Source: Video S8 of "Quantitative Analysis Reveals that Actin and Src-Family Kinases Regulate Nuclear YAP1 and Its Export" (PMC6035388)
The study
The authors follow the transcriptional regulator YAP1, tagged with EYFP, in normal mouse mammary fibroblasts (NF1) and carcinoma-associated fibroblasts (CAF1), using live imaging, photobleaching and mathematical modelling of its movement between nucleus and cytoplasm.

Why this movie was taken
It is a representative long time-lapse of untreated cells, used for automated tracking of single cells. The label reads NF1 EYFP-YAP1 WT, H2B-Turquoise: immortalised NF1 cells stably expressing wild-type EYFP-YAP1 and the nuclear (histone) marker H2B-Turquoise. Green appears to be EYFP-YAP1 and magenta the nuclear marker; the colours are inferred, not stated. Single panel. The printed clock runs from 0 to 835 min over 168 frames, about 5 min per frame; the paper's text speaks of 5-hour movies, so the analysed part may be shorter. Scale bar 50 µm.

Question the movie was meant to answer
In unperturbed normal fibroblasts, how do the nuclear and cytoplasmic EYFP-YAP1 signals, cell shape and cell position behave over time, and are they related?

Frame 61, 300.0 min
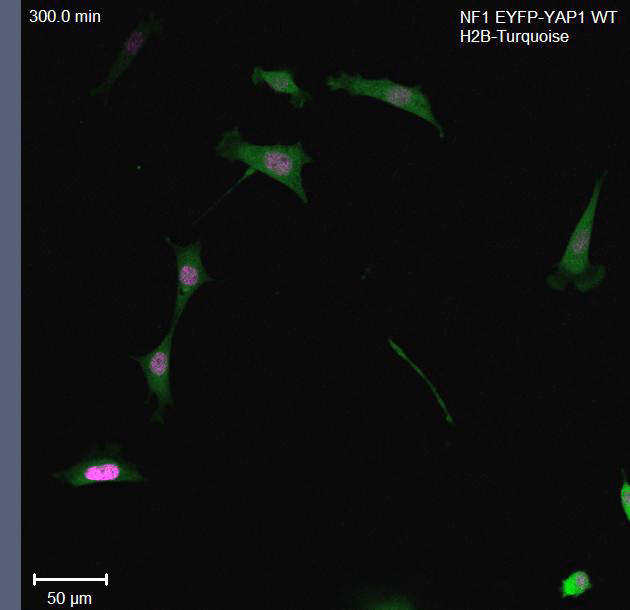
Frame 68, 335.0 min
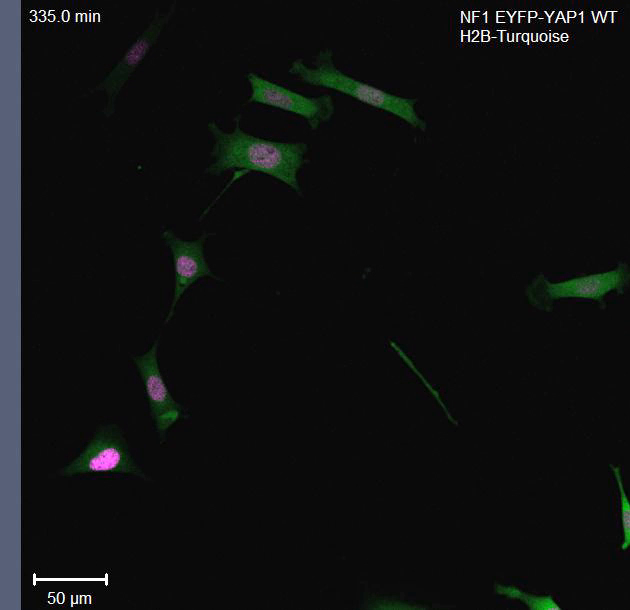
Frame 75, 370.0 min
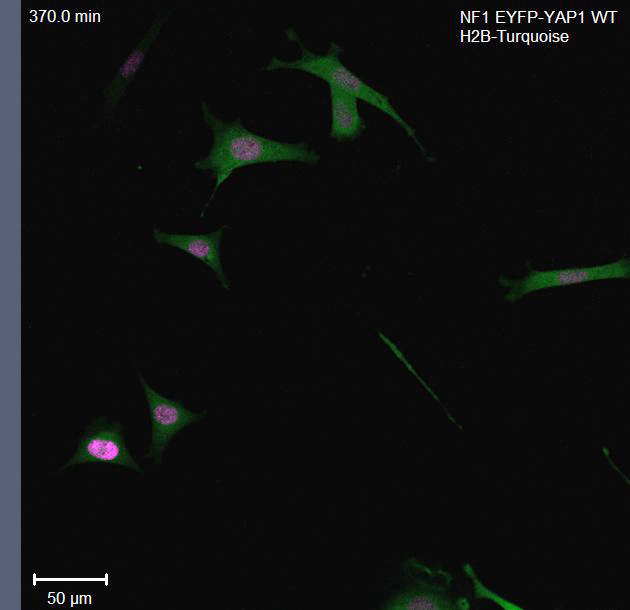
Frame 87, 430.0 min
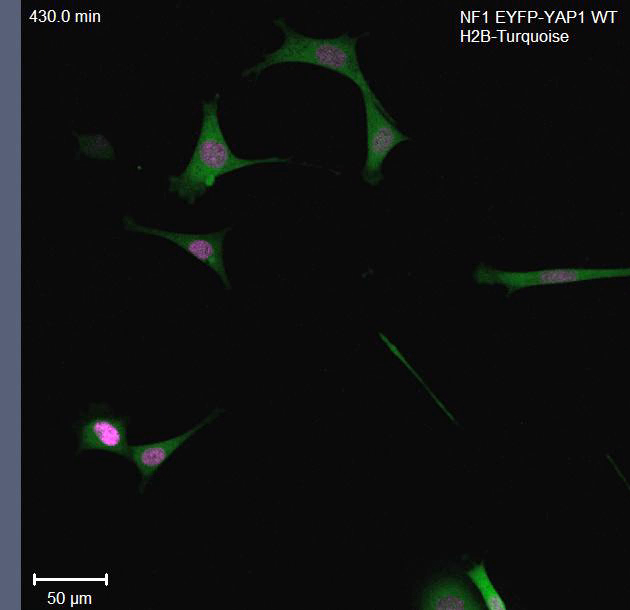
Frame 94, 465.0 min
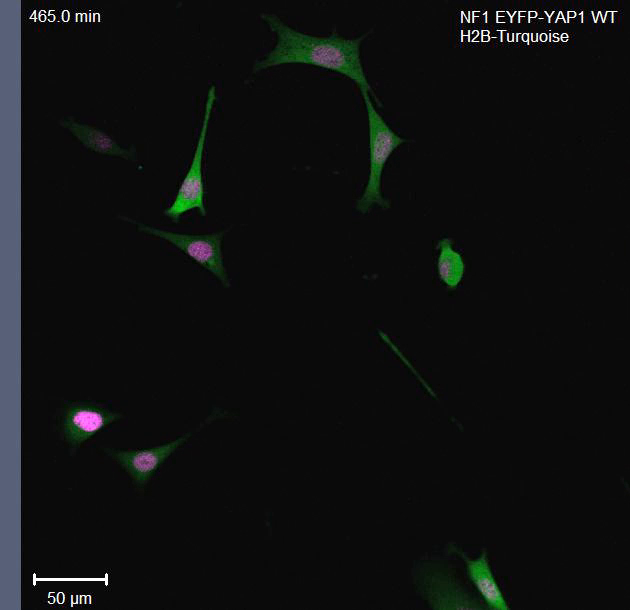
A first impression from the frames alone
Nuclear EYFP-YAP1 falls after abrupt whole-cell collapse and rebuilds slowly on respreading. In the frames, three cells collapse within about 5-15 min, and their nuclei then turn darker than the cytoplasm in EYFP-YAP1 (ratios about 0.6-0.8 in the notes). The dip often lags the shape change by 10 min or more and takes about one to two hours to recover. H2B holds or brightens meanwhile, so H2B spill would hide the dip rather than create it. The right-edge nucleus stays depleted after the outline has begun to grow again. From other work, tension favours nuclear YAP1. The inference is that one mechanical release in an unperturbed cell triggers net export or reduced import with its own time course, while ordinary crawling and nuclear bending do not. Loss of nuclear volume or nuclear pore relaxation on recoil are alternatives to LATS signalling.

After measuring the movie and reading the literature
YAP1 ratio dips after three fibroblasts recoil
In one movie, three migrating fibroblasts recoiled abruptly six times, and each time the nuclear-to-cytoplasmic YAP1 ratio fell, in five of the six reaching its low point half an hour or more later while the cell was already respreading; how much of this is YAP1 leaving the nucleus rather than the cell changing thickness is not settled.

Limits first. No inert-protein, z-stack or pathway test is possible here, and the pooled automatic test in this movie did not show a general effect (median change -0.02 in 39 area-loss windows). What follows rests on six hand-picked collapses in three cells of one field.

These fibroblasts lose their hold, snap into a compact body within a few frames, and respread. In six of six such collapses the nucleus became darker than the cytoplasm in EYFP-YAP1, the ratio reaching 0.58-0.75, visible by eye.

The timing is the interesting part. Cells are smallest at 5-15 min. In five of six the ratio is lowest at 30 min or later, when area has already regrown 1.3-1.9-fold; in the sixth the two minima coincide. The lower-right cell is cleanest: at nearly equal area and total signal its ratio is 0.99, 0.73, then 1.04, and its nuclear YAP1 goes 105, 92, 106 while histone goes 90, 91, 94. One central-cell collapse behaves similarly (75, 66, 74; histone 55, 57, 52). That makes two of six with a clear fall and return.

Other events are weaker. In two, histone fell too. In one, integrated nuclear signal was unchanged. After the first central collapse, and in a slow rounding of a fourth cell, nuclear YAP1 did not clearly fall and the ratio dropped because the cytoplasm brightened. Two other area losses gave no dip. So part of the dip is thickness, and the claim that histone holds or brightens is not upheld. Recovery took 50-70 min in three, about two hours in the right-edge cell, and was not cleanly seen in two.

By the paper's rates YAP1 exchanges within a minute or two, so a half-hour descent implies a slower upstream change. That is inference; export, import, LATS, calcium and nuclear volume are untested. In CAF1 one of two usable events dipped, without recovery.

The source paper reports that rounding goes with falling N/C, as pooled correlations peaking at zero lag. Figure 5 has no event-aligned curve; Figure S5 could not be opened. The nearest precedent is the 'localization-reset' of epithelial cells: about 25 min depletion and 50 min recovery after calcium release, with nuclear compression and LATS dependence. What is left as new is a similar cycle after spontaneous recoil in three fibroblasts: a new case of a known kind. Aligning the paper's 452 tracks to collapse, with an inert protein as control, would decide it.

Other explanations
1. Geometry only (about 30%): thicker perinuclear cytoplasm lowers the ratio without transport. For: the ring rises 20-40% early; in the slow rounding and after f60, nuclear EYFP does not clearly fall; f159 nuclear content is unchanged. Against: N/C deepens while area regrows; lower right is 0.73 then 1.04 at nearly equal area and total; nuclear EYFP falls and returns with steady H2B in 2 events. Perinuclear thickness could still lag the outline, so it is not excluded.
2. Nuclear shrinkage then re-swelling dilutes YAP1 (about 20% as a contributor, not exclusive): lower-right nuclear area 358 -> 250 -> 337 over the dip. Against: H2B signal stayed roughly constant; EYFP later rose at slightly larger nuclear area.
3. Focus or illumination pulses (about 5% for the whole effect; a larger share of the right-edge and f100 nuclear falls, where H2B fell too). The bystander index is imperfect: that cell was itself rounding and respreading about f105-120.
4. Chance fluctuation or slow drift (about 10%): N/C also drifts without collapse, e.g. lower right from 1.92 at f89 to about 0.97 at f107 (frame edge, merged outline), and its later overshoot. Against: six similar collapse-locked curves.
5. Mitosis: not seen in the measured cells; one nucleus before and after.

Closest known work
PMC7486942 (opened; Nat Commun 2020, MCF10A and hESC): the nearest. 'Localization-resets': nuclear YAP depletion about 25 min and re-enrichment about 50 min after thapsigargin, with nuclear compression and LATS1/2 dependence; after wounding, brief accumulation, depletion about 20 min, return about 3 h; spontaneous 30-60 min fluctuations; resets also induced by altered contractility. Same: time course, reversibility, nuclear shrinkage. Left as new: a similar cycle following the spontaneous recoil of single migrating fibroblasts (3 cells), not found in the passages read.
PMC6035388 (opened; source): same cells and coupling; only pooled zero-lag correlations.
Abstract only: PMC8767199 (mitotic reset, nuclear YAP pattern in migrating embryonic cells); PMC5552318 (jasplakinolide rounding inactivates YAP); PMC5122377 (YAP phosphorylation on suspension, reversed on reattachment); PMC5289939 (cell shape statistics and YAP).

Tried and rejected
- Pooled cross-correlation of area and N/C changes in this movie: small and irregular (-0.15 at 0 min, +0.17 at 5, +0.18 at 15); does not demonstrate a lag.
- Area-loss windows against null windows: median -0.02; does not support a general effect.
- Automatic events in NF1, 11 hits: dips at f39 (1.18 -> 0.89 -> 1.14), f102 and f129 (the last two are hand-tracked collapses); marginal at f147 (0.94 -> 0.87) and f29 (0.91 -> 0.77, but 0.77 also just before); none at f10 (area 2540 -> 1360, N/C about 0.8 then rising) or f54 (2190 -> 1335, 0.97 -> about 1.0). f7, f21 (small unstable outline), f92 and f121 were not clean and showed no consistent dip.
- Gn/H2B as a focus correction: rejected early after collapse because H2B dims as the nucleus leaves the plane; at the right edge it does not show a lasting fall (0.91-1.05 before, 0.94-1.07 at +12 to +14 frames).
- Tracker swaps after f73 and f116: reassigned or discarded. First automated run returned nothing.

